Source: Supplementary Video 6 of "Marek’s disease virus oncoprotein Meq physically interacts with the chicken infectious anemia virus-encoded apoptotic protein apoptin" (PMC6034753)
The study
The authors express Meq, a Marek's disease virus oncoprotein, and apoptin, a chicken anemia virus protein, alone or together in DF-1 cells (an immortalised chicken embryo fibroblast line), and follow apoptosis by live imaging.

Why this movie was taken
It is one of six condition movies (apoptin, Meq, Meq plus apoptin, transfection control, caspase 3/7 control, negative control), here most likely the negative control cells. The paper does not say exactly what these cells did or did not receive. Single panel: phase contrast (grey) with the green fluorescence channel overlaid. In the assay, green objects report caspase 3/7 activity and are counted as apoptotic cells. IncuCyte ZOOM, 10x objective, 96-well plate, one image every 2 h, printed clock from day 0, 0:00 to day 3, 20:00 (92 h). Field 1.70 x 1.27 mm; scale bar 300 µm.

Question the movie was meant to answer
How do cell number, cell appearance and the count of green objects behave over time in this control condition?

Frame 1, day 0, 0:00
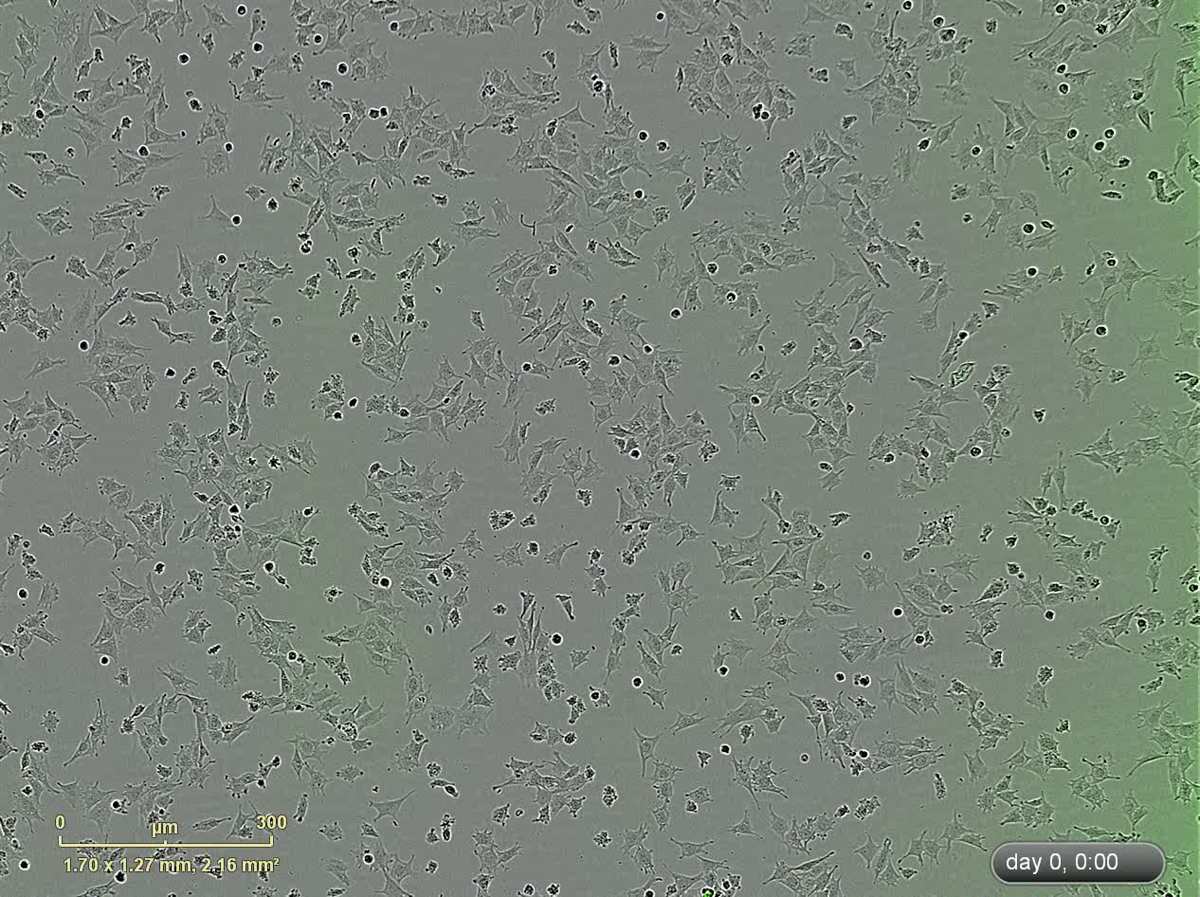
These are DF-1 cells, immortalised chicken fibroblasts that grip the plastic through adhesions, crawl with actin-driven protrusions and divide until neighbours crowd them. Their death machinery is normally held in check. When apoptosis is triggered, initiator caspases activate executioner caspases such as caspase 3 and 7, which dismantle the cell. The green reporter marks that step; in common assays of this type, the caspases cut a DEVD peptide and release a DNA-binding dye, though the exact reagent is not stated here. If this is the negative control, it measures how much these cells grow and die without Meq or apoptin, the baseline for judging either protein.

At the start the culture is subconfluent: most cells are attached and spread, with pointed protrusions, in loose clusters separated by open substrate they could grow into. A substantial minority are compact and round or shrunken and knobbly. One frame cannot tell whether these are dividing, still attaching, stressed by handling or dying. Signal is nearly absent. Only one object is distinctly positive, at the lower edge; one further cell, in the close-up, is just above background at roughly a tenth of that brightness. Most rounded cells therefore show no detectable executioner activity, provided the reporter is present. The diffuse glow along one side is uneven background, not apoptosis.

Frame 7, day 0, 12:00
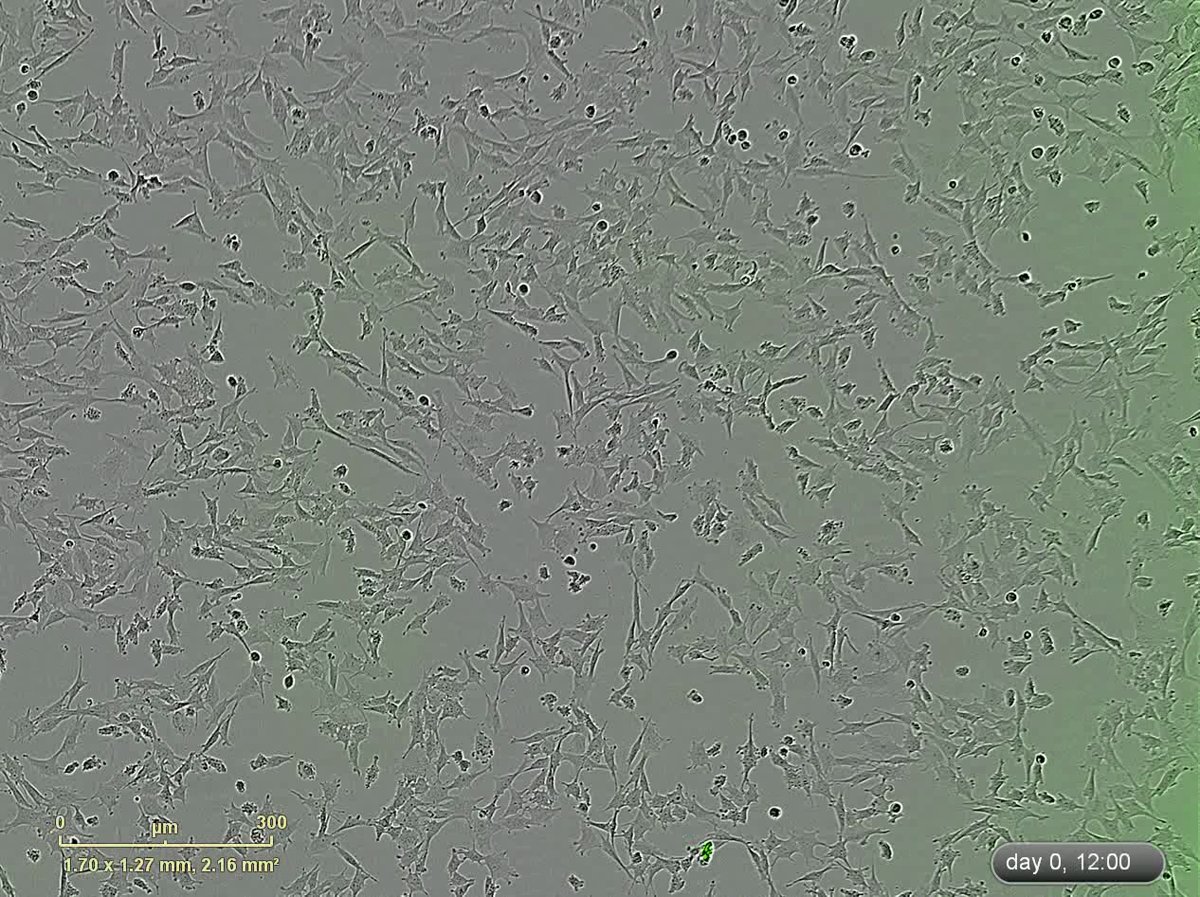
The fibroblasts are settling in and starting to fill the free substrate, with almost no executioner caspase activity. Over 12 h many cells change from compact, short-spiked shapes to long spindles with extended processes, and the loose clusters join into chains and local swirls. Rounded cells become fewer, so many of those at the start were probably still attaching or recovering from handling; some may have detached. Underneath, new adhesions probably anchor actin bundles that stretch each cell along its direction of crawling. The cells cover more of the field and look more numerous, which suggests division has begun, but spreading also adds coverage and images 2 h apart cannot follow individual mitoses.

Only one clear reporter-positive object remains, at the lower edge, perhaps the one seen there at the start. The faint positive cell noted earlier had no signal 2 h later, so it is weak evidence of apoptosis. Rounded cells that persist without signal show that rounding alone does not mean caspase-dependent death.

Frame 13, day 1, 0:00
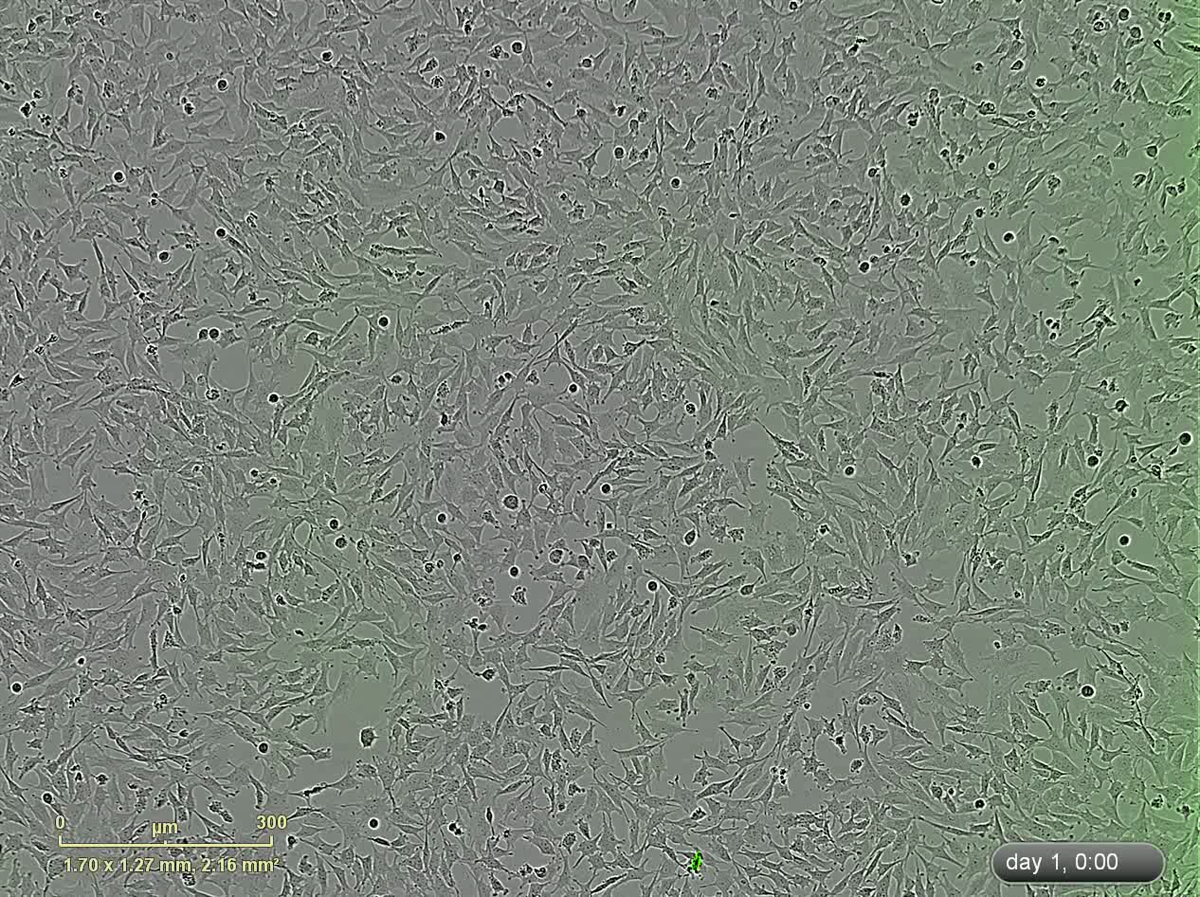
The fibroblasts are now proliferating as well as spreading. Many more cell bodies are packed in, and bare substrate shrinks from roughly a quarter of the field to a few percent. Individual cells are no larger than before, so division probably contributes most, with some migration into the field. DF-1 cells elsewhere double about once a day (PMC4053150). Smooth, round, bright-rimmed cells, including a side-by-side pair, are probably mitotic, though 2 h sampling cannot confirm it.

At 16:00 the cells briefly contract: their bodies thicken and edges draw in while some thin, flat cells stay sharp, and by 18:00 they are spread again. A focus error is therefore an unlikely explanation. The same pulse appears at 16:00 in the movies of the other five conditions, most strongly in the two other controls, so its cause acted on the whole plate, such as cooling, handling or liquid addition. In those five movies many reporter-positive cells also begin to appear at 16:00, perhaps because reagent was added then. No such onset occurs here, so these cells may simply lack the reporter.

The only distinct positive object is still the one at the lower edge, a compact body about 30 µm long that turns and stays nearby. Its signal predates 16:00, so it is probably a dead-cell remnant or fluorescent debris rather than new apoptosis.

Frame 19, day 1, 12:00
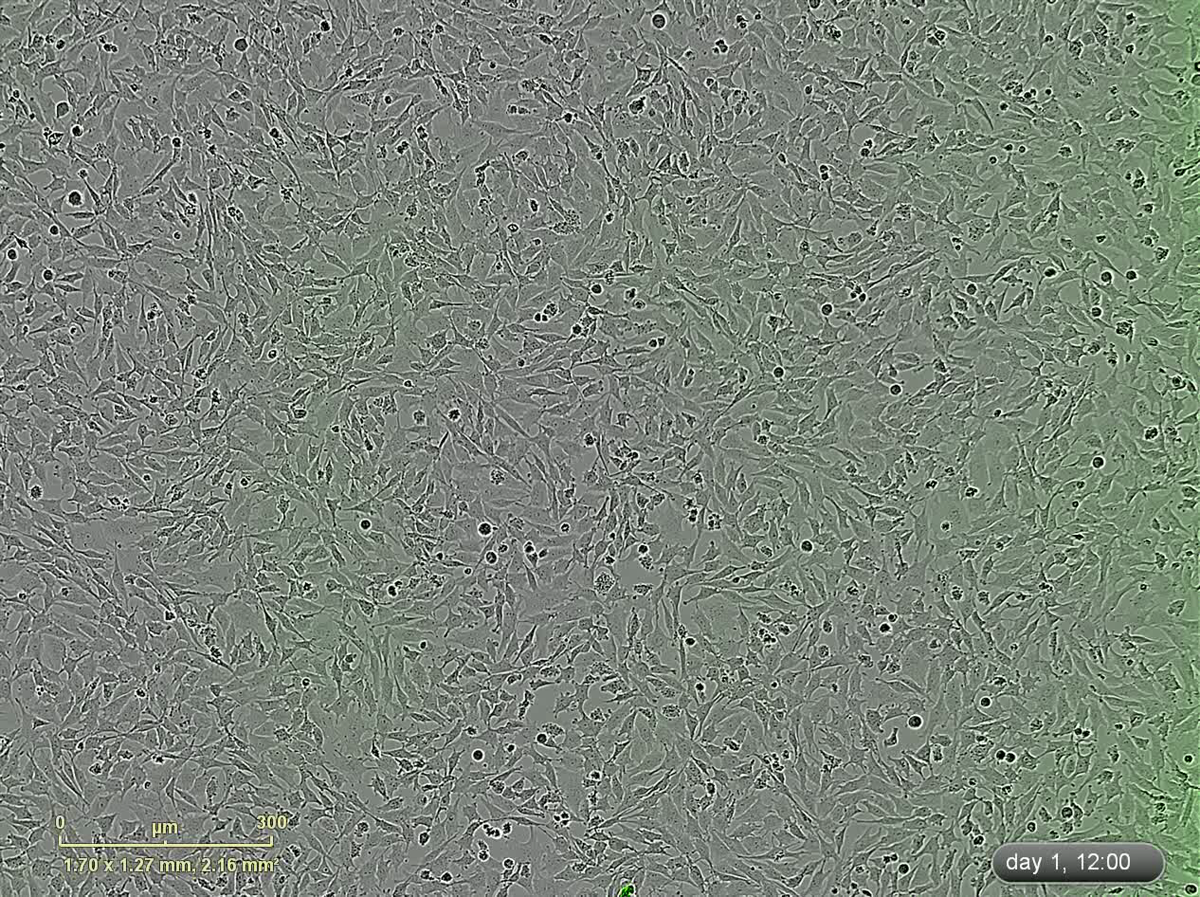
The fibroblasts keep proliferating and are closing into a nearly continuous monolayer. Cell bodies are more tightly packed, and the larger gaps left at day 1, 0:00 have mostly shrunk to slivers as cells move in and align in local streams. This is gradual, and growth has not visibly stopped.

Smooth, round, bright-rimmed cells, some in side-by-side pairs, occur in every image, but mostly at new places 2 h later. That turnover supports the earlier reading of mitosis: cells probably round up, divide and respread within about one interval, although some could simply detach or drift. Knobbly clusters also seem more common, especially among the lower cells. They could be daughters still respreading, loosely attached cells or dying cells, but they carry no reporter signal.

The lone reporter-positive object shifts to the lower edge, is not visible at 8:00, then reappears there. Crawling cells probably drag it, which fits a remnant. No new caspase-positive cell is evident, so crowding has not yet raised detectable apoptosis.

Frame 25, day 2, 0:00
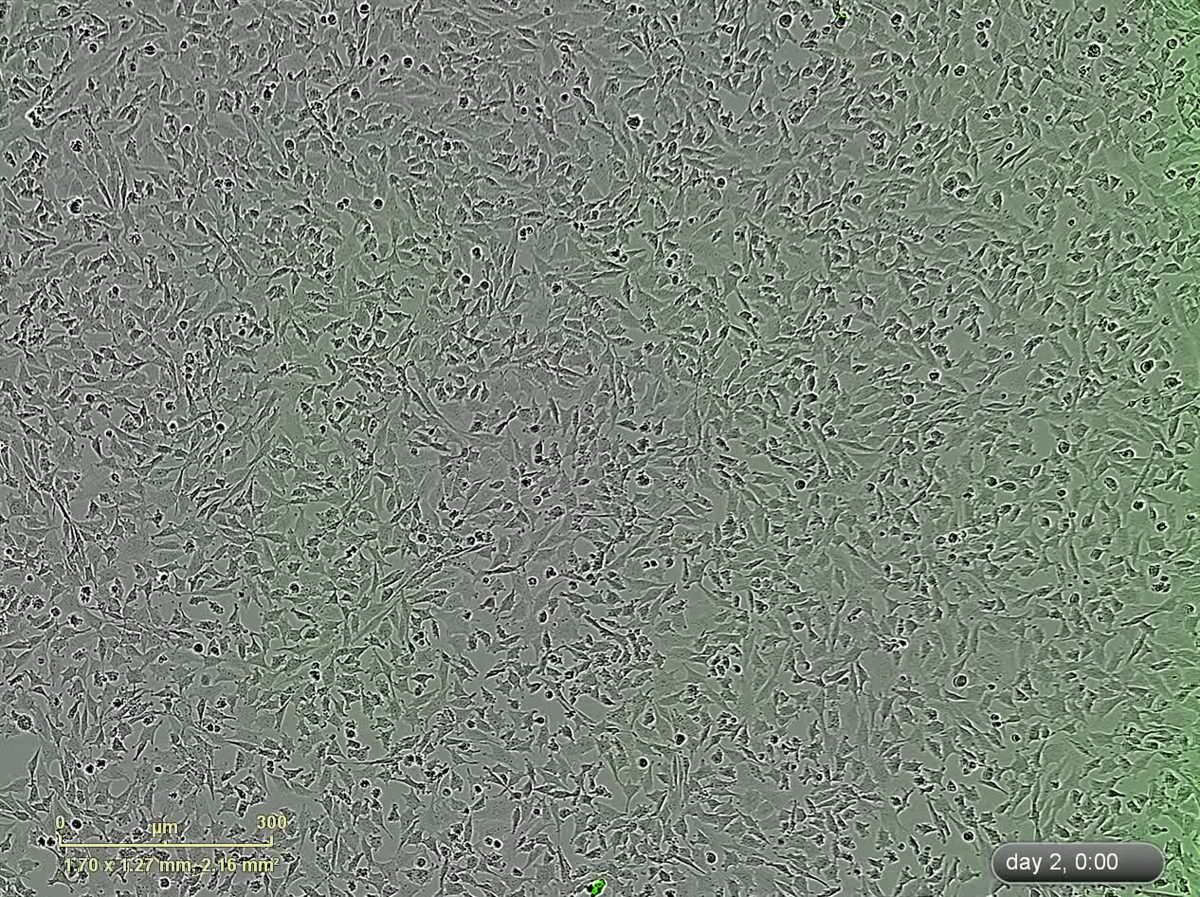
The fibroblasts finish closing the layer and then begin to pull in their margins. Almost no bare substrate remains through 18:00. From about 20:00, and clearly by 0:00, cell bodies become shorter, thicker and more angular, and slivers of substrate reopen. Broad, thin cells stay sharp beside the contracted ones, so this is a change in the cells and not a loss of focus. Actomyosin contraction or weakened adhesion could do it, perhaps from crowding or spent medium. The movies of the other conditions show no comparable change at this time, so a plate-wide disturbance is unlikely; this well may simply have become crowded sooner. Cell bodies look somewhat more numerous than at day 1, 12:00, so retraction starts while the population is probably still growing.

Smooth, round, probably mitotic cells are common until about 16:00, then appear scarcer, so division may be slowing as neighbours crowd; retraction makes this hard to judge.

One cell at the upper edge, only faintly above background at 14:00, is clearly positive at 16:00 and then persists with fluctuating brightness, a candidate for one new apoptotic cell. The widespread retraction brings no matching rise in signal. The older lower-edge object again vanishes and returns at the border, as small shifts of the imaged field would make it do.

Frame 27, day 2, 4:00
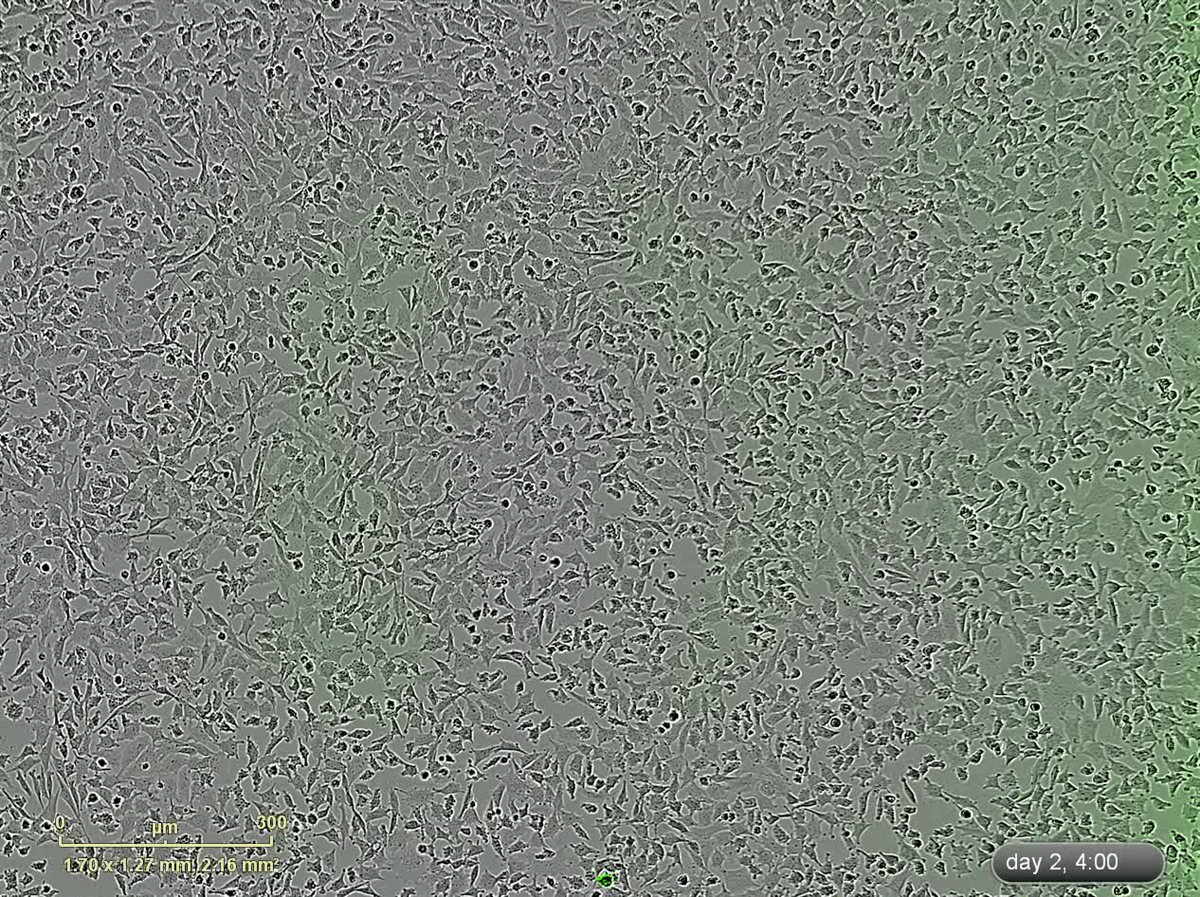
The fibroblasts keep pulling in, and the monolayer is loosening. Between 0:00 and 4:00 many spindle-shaped cells become short, angular or knobbly, and wider strips of bare substrate open between them, most clearly in the close-up area. The cells remain numerous, so the gaps reflect smaller footprints more than cell loss. The retraction has now lasted since about 22:00, unlike the brief day 0 episode, and some broad, flat cells still show thin, granular sheets among the contracted ones. Both points make a focus change a weaker explanation. Cells are probably contracting their actomyosin or losing adhesions, perhaps because medium is depleted or acidified, but the movie cannot identify the trigger.

Smooth, round, probably mitotic cells persist but look sparse in the close-up by 4:00, consistent with slower division. No caspase signal accompanies the shrinking cells, so this is not detectable executioner-driven apoptosis. The lower-edge object persists; the upper-edge candidate is gone at 4:00, perhaps only shifted out of the field.

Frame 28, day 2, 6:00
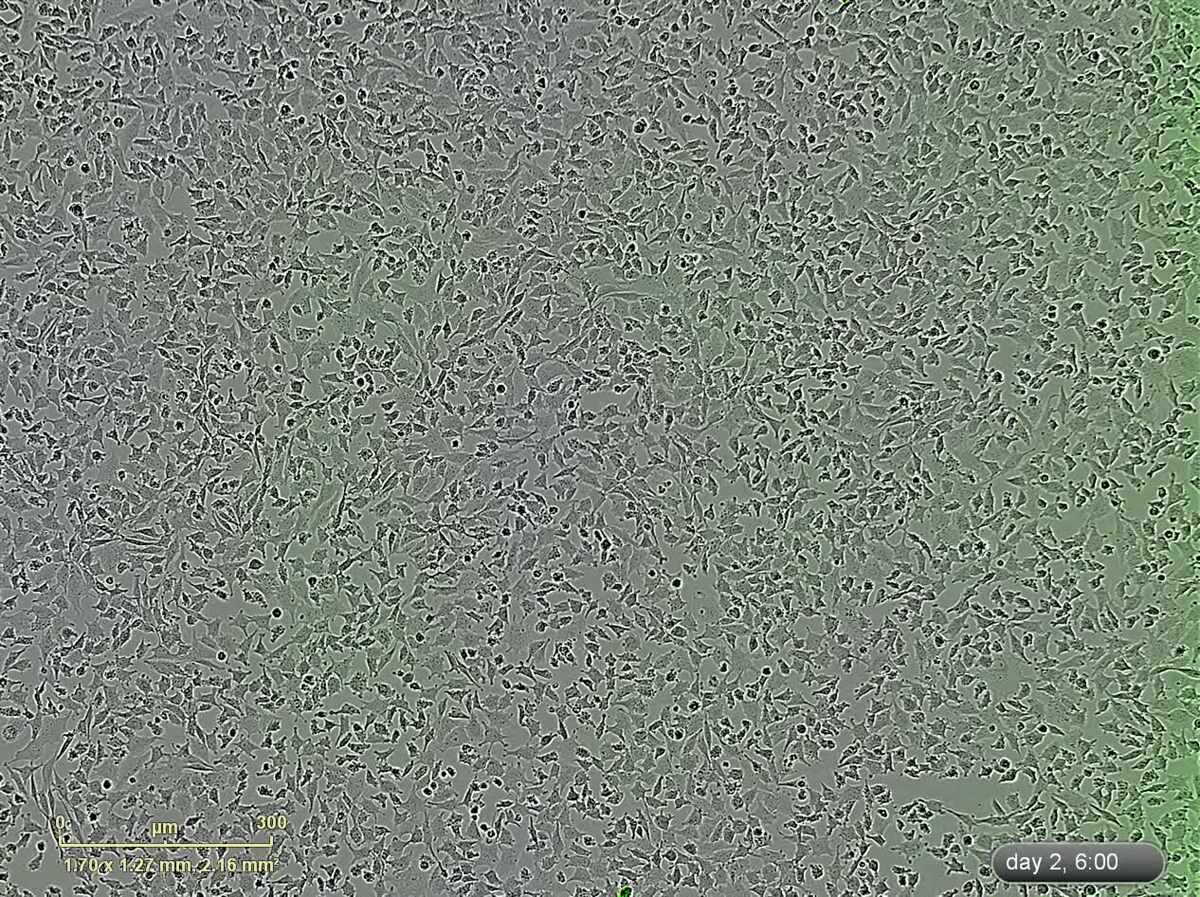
The fibroblasts stay retracted but do not clearly contract further, so the loosening seems to be slowing or levelling off. At 6:00 most are still short, angular or knobbly and separated by bare substrate, much as at 4:00. Many keep pointed corners and thin, granular sheets, so they still hold adhesions at their tips while the edges between are drawn in. That fits partial loss of spreading under actomyosin tension better than wholesale detachment, and cell density is not visibly lower. Two hours is too short to call this a plateau.

A few smooth, round, bright-rimmed cells remain, so some division probably continues, though some may be loosening or dying.

Caspase signal is again limited to the two edge objects. The upper one reappears just as the lower one sits closer to its border, which supports a small field shift rather than a new death. Eight hours of retraction have therefore brought no detectable rise in executioner activity.

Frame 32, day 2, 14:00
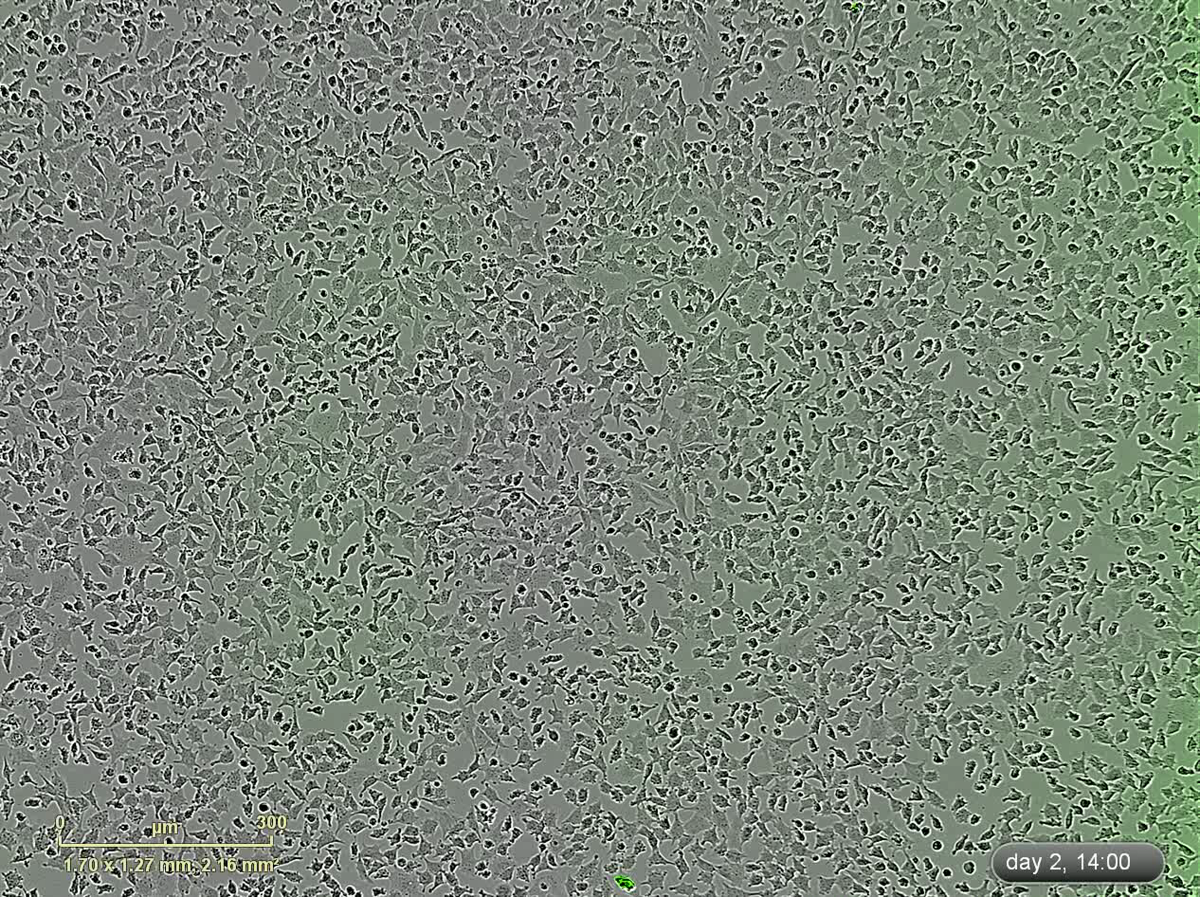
The fibroblasts keep retracting, slowly, so the levelling off suggested at 6:00 did not hold. Most of the remaining spindles and aligned streams give way to short, angular or knobbly cells, and the substrate between them opens into wider, connected gaps by 14:00. Cell bodies still look about as numerous, so shrinking footprints explain the gaps better than mass detachment. Pointed corners and some thin, granular sheets persist, suggesting cells keep some adhesions while losing spread area. After about 16 h, exhausted or acidified medium is a plausible cause, but remains a guess.

Smooth, round, bright-rimmed cells and a few close pairs still appear at changing places, so some division probably continues alongside the retraction.

Caspase signal remains confined to the two edge objects, so executioner-driven apoptosis has not detectably risen. Both now lie slightly farther inside the field than at 6:00, so a field shift alone cannot explain their positions; at least one probably also moves with the cells.

